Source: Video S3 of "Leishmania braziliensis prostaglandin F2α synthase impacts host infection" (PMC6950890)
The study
The authors examine the parasite enzyme prostaglandin F2α synthase (PGF2S) in Leishmania braziliensis, including where it is located while the parasites infect mouse bone marrow-derived macrophages in culture.

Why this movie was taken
It is the control for movies of parasites expressing PGF2S fused to mCherry. Here the parasites (line Lb2903[mCherry::SSU]) express mCherry alone, from the ribosomal locus. Late-stationary-phase promastigotes were left with macrophages for 2 h, the cultures were washed, and they were then kept at 33 °C and 5% CO2 and imaged for up to 48 h. Single panel, fluorescence only; mCherry is shown in cyan pseudocolour. The macrophages carry no label of their own; a separate video merges fluorescence with bright field. There are 100 frames, with no clock printed; the frame interval and exact start and end times are not clearly stated. A scale bar is drawn without a length (5 µm in the related figure, but not confirmed for this video).

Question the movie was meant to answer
Where is the mCherry signal from these control parasites over the course of infection, and does its distribution change?

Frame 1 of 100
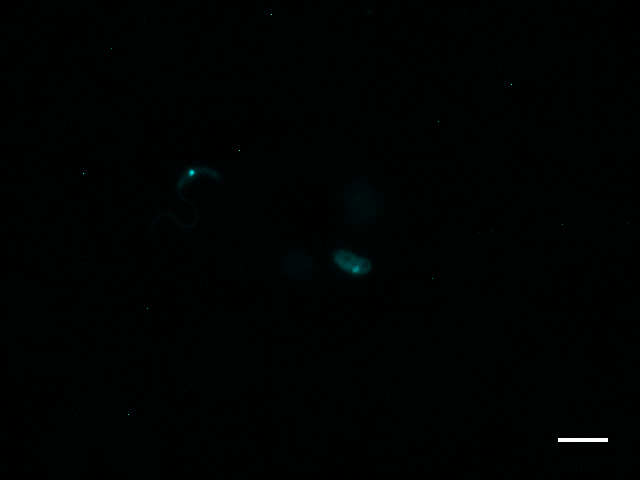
Leishmania braziliensis alternates between the flagellated promastigote of the sand fly and the small, round amastigote that lives in macrophages. Normally a macrophage engulfs the promastigote into a phagosome that fuses with lysosomes, and there the parasite shortens its flagellum, rounds up and eventually divides. mCherry expressed alone from the ribosomal locus carries no fused enzyme, so it should spread through the cytosol. The movie therefore tests how much of any pattern seen with PGF2S-mCherry comes from the fluorophore or the changing parasite shape.

Two forms are in focus, and the bright-field companion of the same field places both within the outline of one large macrophage packed with vesicles. One is still a promastigote, lying near the macrophage's edge, with a slender curved body and a flagellum longer than the body, proportions that fit an infective late-stationary cell. mCherry fills its body weakly and extends faintly into the flagellum, but concentrates in one spot in the flagellar half of the body. The other parasite lies beside the macrophage nucleus, a stout oval with no visible flagellum, probably already remodelling toward an amastigote. Its cytosol is brighter, with dimmer areas that may be nucleus or vacuoles, and one bright spot. The spots may be lysosomal or endosomal, since mCherry keeps its fluorescence in lysosomes of other cells (PMC3931630). The two faint hazes are large, rounded, dark bodies of the same macrophage, close to its nucleus; what they contain is unknown.

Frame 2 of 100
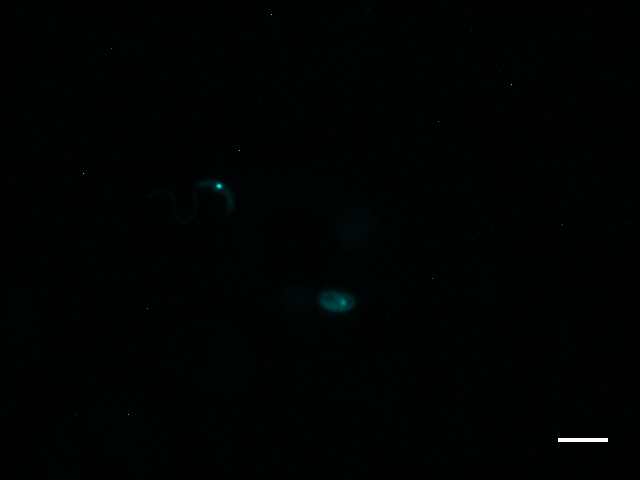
The macrophage is spreading in a new direction and carrying its parasites with it. In bright field it pushes out a broad ruffled front, and its nucleus, the oval parasite and the two rounded bodies all shift toward it, while neighbouring cells stay almost in place. That rules out stage drift as the main cause.

The promastigote lies near a different edge of the same cell and takes another path, within about a body length. Its body has turned and its flagellum holds a new wave, so it is not rigidly fixed, but whether the flagellum beats or is bent by host movement cannot be told from two frames. The oval cell also rotated, bringing its spot in from the margin, probably by rolling rather than by moving mCherry.

The distribution of mCherry is otherwise unchanged. Each parasite keeps a single spot over a diffuse cytosolic signal.

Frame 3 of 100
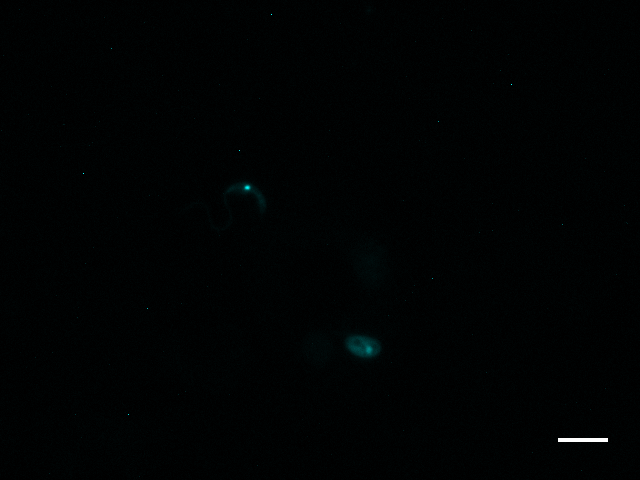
The promastigote was displaced without reshaping: its body keeps the same arc and its flagellum nearly the same S-shaped wave, only slightly tilted. A freely beating flagellum would rarely be caught twice in so similar a bend, so this one may be stalled or held by the vesicle-filled macrophage around it. A chance match in beat phase remains possible. Its fainter flagellum more likely reflects focus than loss of mCherry.

The macrophage keeps turning its long axis toward its new front. Its nucleus, the oval parasite and the two rounded bodies travel with it, the oval parasite by more than a body length, while the promastigote near the far edge moves less. Unequal travel within one host means the macrophage deforms as it crawls.

The oval cell's clearer round dark area excludes cytosolic mCherry. Because mCherry is small enough to enter nuclei, a vacuole is a good candidate. Each parasite still has one spot over diffuse signal, so mCherry has not redistributed.

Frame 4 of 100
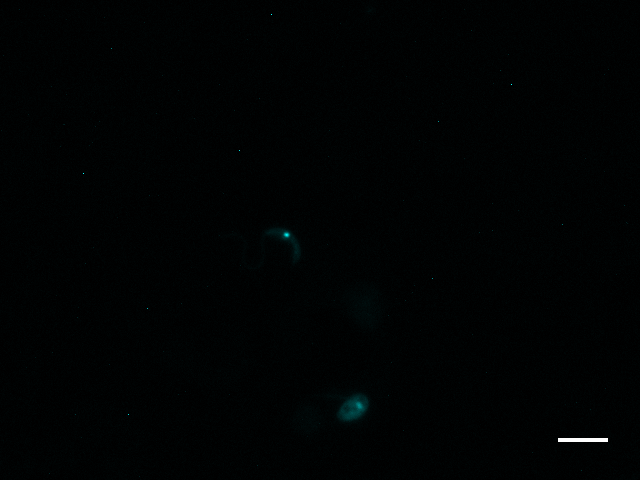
The promastigote is probably being carried passively by the macrophage rather than swimming. It moved about a body length, yet its body arc and flagellar wave again kept almost the same shape and orientation. Leishmania flagella normally beat many times a second, so the same bend in three successive frames makes a chance match in beat phase less likely. The flagellum is probably stalled, either held in the crowded rim of the macrophage or on a parasite that has become immotile.

The host explains the partly shared movement. Its body has drawn in from its former side and narrowed along a new axis, taking nucleus, oval parasite and rounded bodies with it. Their unequal distances fit a deforming cell, and the neighbouring background did not shift as drift would require.

The oval parasite swung by roughly 50–60 degrees, and a very faint streak now runs from its side. This could be a flagellum, making the earlier "no visible flagellum" provisional. Its dark area is less distinct, probably because the cell rolled or shifted focus. Each parasite still has one mCherry spot over diffuse signal.

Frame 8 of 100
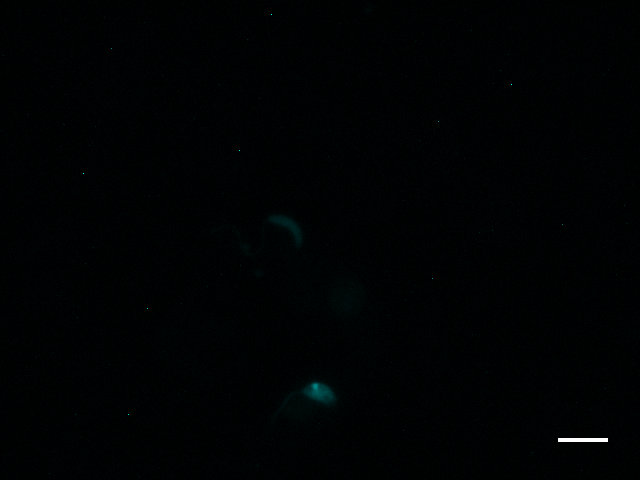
The promastigote's bright compartment has emptied, apparently in part into its own cytosol. The mCherry spot vanished in a single step right after the previous frame, and in that step the rest of the body became about a quarter brighter, having been steady before. That fits rupture or dispersal of a mCherry-filled compartment better than loss of focus, since the body stayed sharp, although not all of the spot's signal was recovered. The total then fell by about a fifth over the next frames while the body kept its arc. Faint, mobile specks now appear beside the flagellum among the macrophage's vesicles, so some expulsion is also possible, but none can be traced back to the spot.

The flagellum still holds nearly the same wave, strengthening the case that it is stalled.

The oval parasite clearly has a flagellum, a long curved one leaving its tapered end, so it is less amastigote-like than I suggested. Its spot persists near the flagellar base. In Leishmania the lysosome is a long tubule running from the flagellar pocket region toward the posterior (PMC7002101), so an endosomal or lysosomal site remains plausible.

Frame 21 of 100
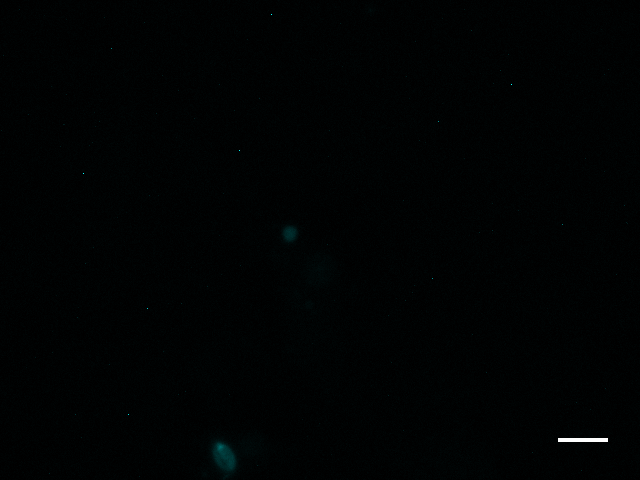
The former promastigote has lost its elongated form and collapsed into a small sphere inside the macrophage. Its arc first bulged into a knob at the end away from the flagellum, leaving a thinner front, then the remainder shortened into that mass until the cell was round. Leishmania shape depends on microtubules beneath the membrane, so this cell probably remodelled or lost that corset. Rounding fits differentiation toward an amastigote, but the cell also lost roughly a third of its remaining mCherry signal while the oval parasite lost far less, which leans toward degeneration or protein breakdown. Slow leakage cannot be excluded. Its flagellum faded as the body rounded and can no longer be traced.

The oval parasite moved away from it because the macrophage itself stretched: bright field shows nucleus and oval parasite drawn toward one end of the cell, squeezed past a small neighbour, with the sphere left in the other. Its spot lay beside the flagellar base for the first half of this interval, then at the opposite end from one frame to the next. Either the spot moved within the lysosomal system or the flagellum had been folded across the body. Its flagellum is not lost; the body now sits at the field's edge and the flagellum runs out of view.

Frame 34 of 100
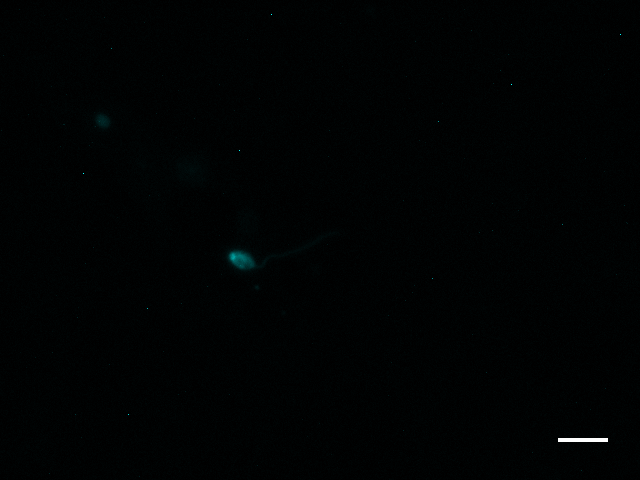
The oval parasite is still flagellated, so it has not completed the change to an amastigote. Its flagellum came back into view as the macrophage moved off the field's edge and has stayed visible, two to three times as long as the body, with no sign of gradual shortening. It swung through more than a right angle in an orderly sweep, bending near its base while the body turned about half as far. That suggests slow repositioning, probably by limited flagellar activity or by the surrounding macrophage, though sparse sampling of a fast beat could mislead.

The flagellum consistently leaves the end opposite the mCherry spot, so the spot is now posterior. A lysosomal tubule reaching the posterior remains possible. The body is shorter and brighter with little change in its total mCherry, so it has probably compacted, although tilt adds some of the effect. The haze beside it is the rounded body of the same macrophage, tucked against the nucleus.

The other parasite remains round, without a recovered spot. It has moved into the macrophage's long arm, away from its neighbouring rounded body, and briefly left the field. Its mCherry continued to fall, by about a quarter.

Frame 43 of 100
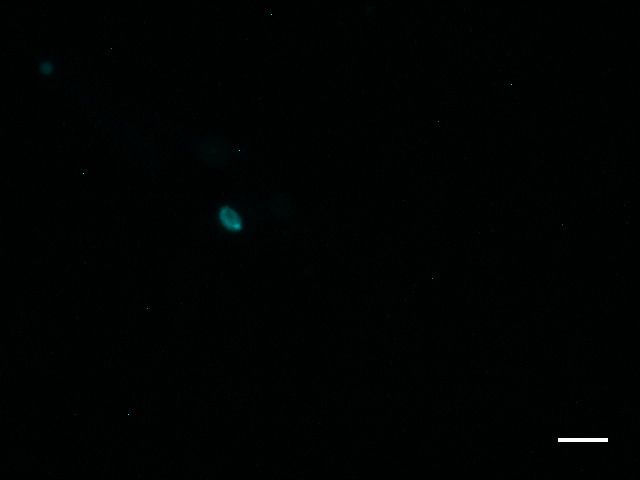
The oval parasite has lost its flagellum from view abruptly, without first shortening. The flagellum stayed at least twice as long as the body up to the frame before, then disappeared in one step, from bright field as well as from mCherry fluorescence. Gradual resorption does not account for this. The flagellum may have been shed, or folded or tilted away, and the frames do not decide between them. In other Leishmania entering macrophages, the flagellum typically shortens over about 16 h (PMC4682162).

The body turned by about 140 degrees in the same step. Before it the posterior mCherry spot had only swung back and forth, ending with a slow turn of about 45 degrees one way while the flagellum swept the other. Opposite turning argues against rotation of the whole cell as one rigid piece. It fits weak flagellar activity, or uneven tugging by the macrophage, in which the parasite stays tucked against the nucleus.

The neighbouring rounded body slid to another side, so the host's interior is rearranging. The round parasite wandered along the macrophage's long arm and partly back, with no regrowth. mCherry remains diffuse in both, with one spot in the oval cell and no drop in its total when the flagellum vanished.

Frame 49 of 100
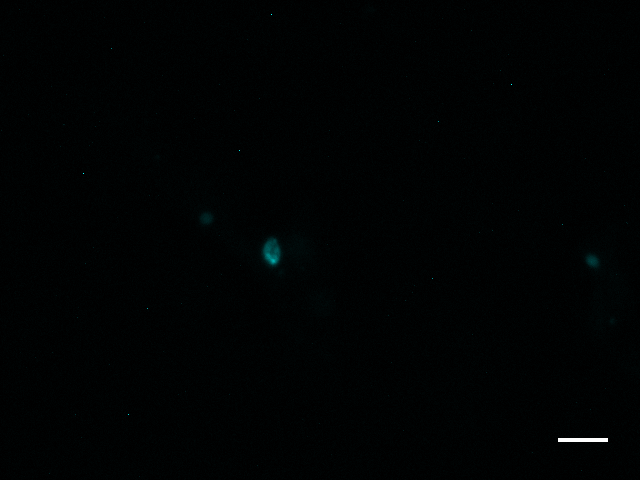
The round parasite is being carried back along the macrophage's long arm toward the nucleus and the oval parasite. It keeps its sphere and shows no flagellum while travelling, in generally lengthening steps, to about two oval body lengths away. Bright field shows it passing through the arm into the wider cell body, so the change in separation is transport or contraction within one host. The oval parasite stayed beside the nucleus and moved with it in the last two steps.

The oval cell swung one way and back. It stayed in focus through these orientations without its flagellum returning in either view, so real loss is now more likely than tilt, although a flagellum wrapped closely around the body could escape notice. Its mCherry spot was briefly drawn into an arc along the posterior margin before looking compact again. A changing view of an elongated compartment, or cytosol squeezed around dark vacuoles, could produce this.

A third compact, mCherry-positive parasite entered inside a second macrophage, slipped to the edge and now lies inside the field. Its large displacements follow that macrophage's crawling.

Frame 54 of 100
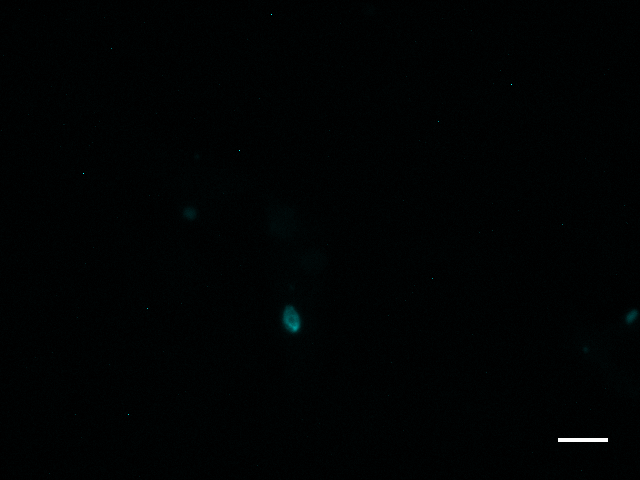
The oval parasite has left the macrophage nucleus and moved into the cell's opposite, narrowing arm. It shifted back and forth with modest swings, then travelled more than one and a half body lengths in the last step while the nucleus, rounded bodies and round parasite barely moved. Bright field shows it still inside the same macrophage, so this is movement within the host rather than separation from it. The round parasite stays near the neck of the long arm, and the two now lie between four and five oval body lengths apart.

The oval cell moved with its spot end leading. Leishmania normally swims flagellum-first, so if the spot is posterior, passive transport is more likely, probably of its vacuole along the host's cytoskeleton or with flowing cytoplasm. No flagellum came back into view, which strengthens the case that it was lost.

mCherry still outlines a dark, vacuole-like area, and the posterior accumulation alternates between a compact spot and a marginal streak, as tilt or focus could produce. The round cell stays diffusely labelled but continues to dim. The third parasite repeatedly leaves view and returns with its macrophage.

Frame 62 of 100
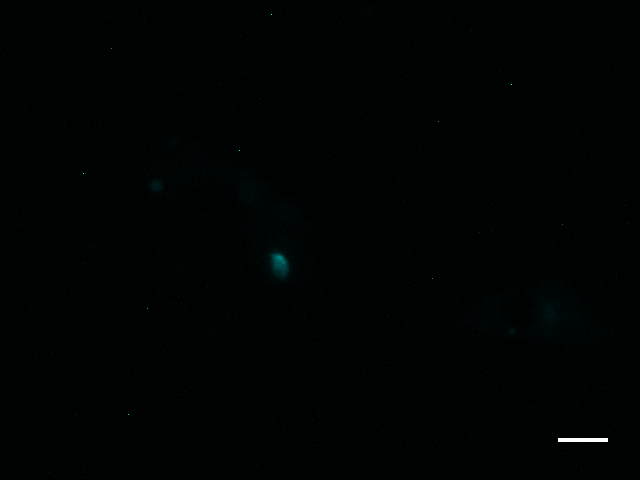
The oval parasite makes an excursion down one arm of the macrophage and is drawn back toward the nucleus. It first moved a little farther away, then reversed and returned by about three body lengths. The faint curved band linking it with the round parasite and the rounded bodies is the macrophage itself, bent around a small neighbouring cell. The macrophage holds this stretched shape during the return, so transport within it probably contributes more than retraction of the arm.

The oval parasite travelled spot-first outward, then rolled by roughly a half turn during its return. Its heading is therefore not tied to one pole, which favours passive carriage over swimming. No flagellum reappears, and mCherry stays cytosolic with its accumulation near one end. Its total signal, almost steady until about the middle of the movie, is now falling, by roughly a sixth in this interval while it is still sharply seen. Breakdown, reduced synthesis, leakage and bleaching could each contribute.

The third parasite roams much farther with its own macrophage, often with a small speck alongside. It has now blurred into a broad haze beside that cell's nucleus, probably by moving out of focus, although leakage of mCherry cannot be excluded.

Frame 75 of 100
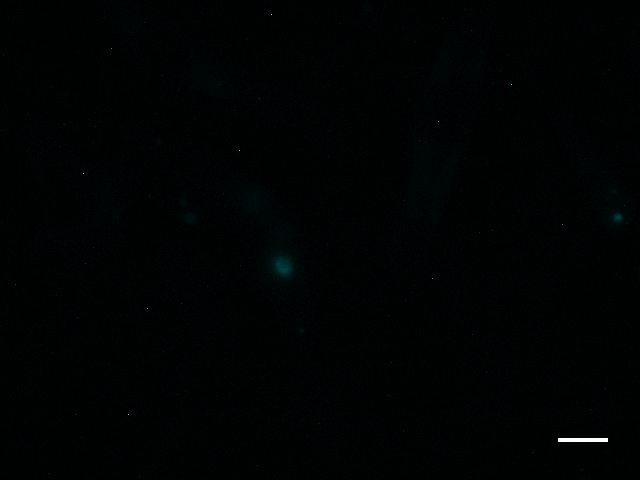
The oval parasite has stayed almost in place beside the macrophage nucleus while its view changed sharply, so it is probably tumbling within one spot, perhaps in its vacuole. It rolled repeatedly, kept its oval shape and end spot, then suddenly blurred into a broad haze. It came back dimmer, rounder and ring-like, with mCherry around a dark centre. Because that change followed the blur directly, an end-on or defocused view is at least as likely as rounding into an amastigote. No flagellum reappeared. Its total mCherry fell by about a quarter, a decline that began while it was still in focus, so dimming is not only blur.

The round parasite drew closer to it, by roughly a quarter of their separation. It remains spherical and has become faint, with a small speck now beside it.

Spindle-shaped macrophages without a visible parasite crossed the field, and they glow faintly too. Such host signal is therefore probably autofluorescence, and the broad haze around the third parasite probably included its macrophage. That haze left view; a compact mCherry-positive spot with a faint tail is now at the field's edge. If it is the same parasite, gross leakage is unlikely.

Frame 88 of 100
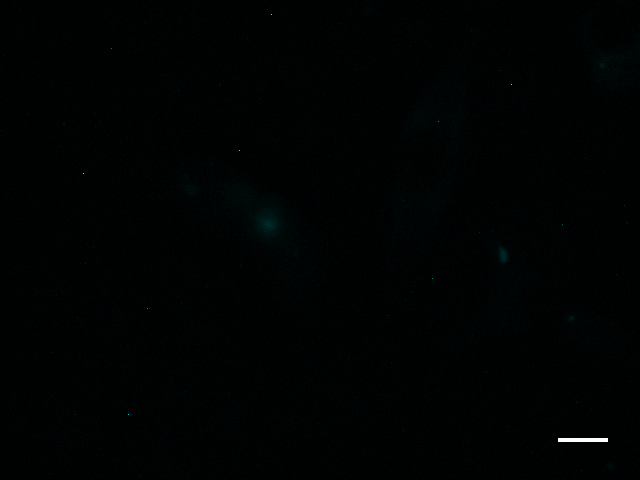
The oval parasite shows a nearly round, hollow outline beside the macrophage nucleus, then slides over that nucleus. Its outline stayed round through several moments, sharpening into a clear ring of mCherry around a large dark centre. That fits a big vacuole displacing the cytosol in an amastigote-like or deteriorating cell, although a repeated end-on view of an oval remains possible. A bright patch returned on one side of the ring. In the last steps bright field shows it overlapping the edge of the nucleus as it blurs into a haze with a bright core, so it has probably left the focal plane to pass the nucleus. No flagellum reappeared. Its total mCherry kept falling, by about a fifth, whether sharp or blurred. The round parasite wavered nearby, faint and increasingly hard to separate from the macrophage's own haze.

A compact parasite, probably the third, returned inside a branched, crawling macrophage and travelled far, now appearing as a teardrop. A speck follows at a distance in another part of the same cell. mCherry fills this parasite's body, arguing against gross leakage if it is the same cell, though it too is dimmer than when it first appeared.

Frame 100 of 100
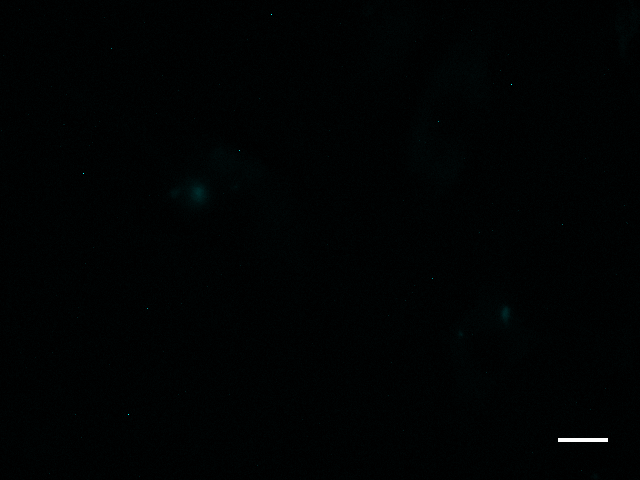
The oval parasite has crossed the macrophage nucleus to the side where the round parasite lies. Bright field shows it overlapping the nucleus while blurred, then emerging sharply on the opposite side, and the pair's separation falls from about two and a half oval body lengths to about one. The macrophage's outline changes little, so the parasite's vacuole was probably moved past the nucleus rather than gathered in by a retracting cell. L. braziliensis amastigotes normally lie in tight vacuoles (PMC4671664), so closeness does not show a shared one.

Once past the nucleus the oval parasite briefly sharpened into an elongated outline, with a bright end patch and a darker interior, so I was too confident that it had truly rounded. It looked smaller than before and then blurred again, without a visible flagellum.

The third parasite moved back and forth within its branched macrophage, and its speck drew closer after a wide separation. The rounded haze with a dark centre is that macrophage's body around its nucleus.

No division was evident. mCherry remains inside the parasites, diffuse with a local accumulation in the oval cell, but it does not end as it began: all three parasites are much dimmer, the oval one holding well under half its starting signal, with no obvious brightening of the host cytosol.

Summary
Leishmania braziliensis promastigotes taken up by macrophages normally shorten the flagellum and round into amastigotes. These parasites carry unfused mCherry, which mainly reports their cytosol. No clock is printed, so times are frame numbers. The bright-field companion of the same field shows that the two parasites present at frame 1 lie in one large macrophage, and that the nearby hazes are rounded bodies inside it.

At frame 1 one parasite is a slender promastigote and the other a stout oval. The promastigote's flagellum held nearly one wave from frame 2 through frame 8, so it was probably stalled. Between frames 4 and 5 its mCherry spot vanished as its cytosol brightened, and by frame 21 its body had collapsed into a dimming sphere. Differentiation and degeneration both remain possible, and the falling signal favours degeneration.

The oval parasite kept a long flagellum, without gradual shortening, until frame 42; it was gone at frame 43 and not seen again. The parasite stayed mostly beside the host nucleus, made an excursion into one arm near frames 54–57, looked ring-like near frames 81–85, crossed the nucleus near frames 88–91 and came to lie close to the sphere. It briefly looked elongated again at frame 94, so lasting rounding was not shown. A third parasite entered in a second macrophage at about frame 45. No division was evident.

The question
MCherry stays within the parasites, mostly diffuse in the cytosol, extending faintly into the flagellum and dimmer over vacuole-like areas. It is not perfectly uniform: the promastigote's spot disappeared into a brighter cytosol, and the oval cell keeps a local accumulation. That spot lay near the flagellar base through frame 14 and at the opposite end from frame 15. There is no sustained redistribution, but the amount changes. The sphere lost most of its signal, the third parasite about half, and the oval cell stayed nearly steady to about frame 50 before losing more than half. Host cytosol did not brighten measurably, and macrophages without a visible parasite glow faintly too, so slight leakage cannot be excluded but gross transfer is unlikely. With three parasites and no clock, the infection stage cannot be fixed.

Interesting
1. The promastigote's spot emptied before the cell collapsed (frames 4–21). Its body brightened by about a quarter as the spot vanished, then the cell dimmed and rounded. A ruptured lysosome-like compartment may have preceded death, or remodelling may have dispersed it. I am confident of the sequence, not of its cause. A tagged cysteine peptidase A to mark the lysosome, a viability dye and an amastigote-stage marker would separate these; LysoTracker would be a poor choice because it stains this organelle weakly (PMC7002101).

2. The oval parasite's flagellum vanished in one step (frames 42–43) without shortening. In other Leishmania entering macrophages it typically shortens over about 16 h (PMC4682162). Shedding is possible, but so is wrapping around the body. Confidence is moderate for loss and low for shedding. A flagellar membrane marker followed in three dimensions at short intervals would tell.

3. mCherry fell in all three parasites, with different timing (frames 5–100). The oval cell's steady first half argues against bleaching alone. Lower synthesis in intracellular forms, breakdown or parasite death could each contribute. The decline is clear; the cause is a guess. Matched imaging at fewer exposures, with a second constitutive marker, would test it.

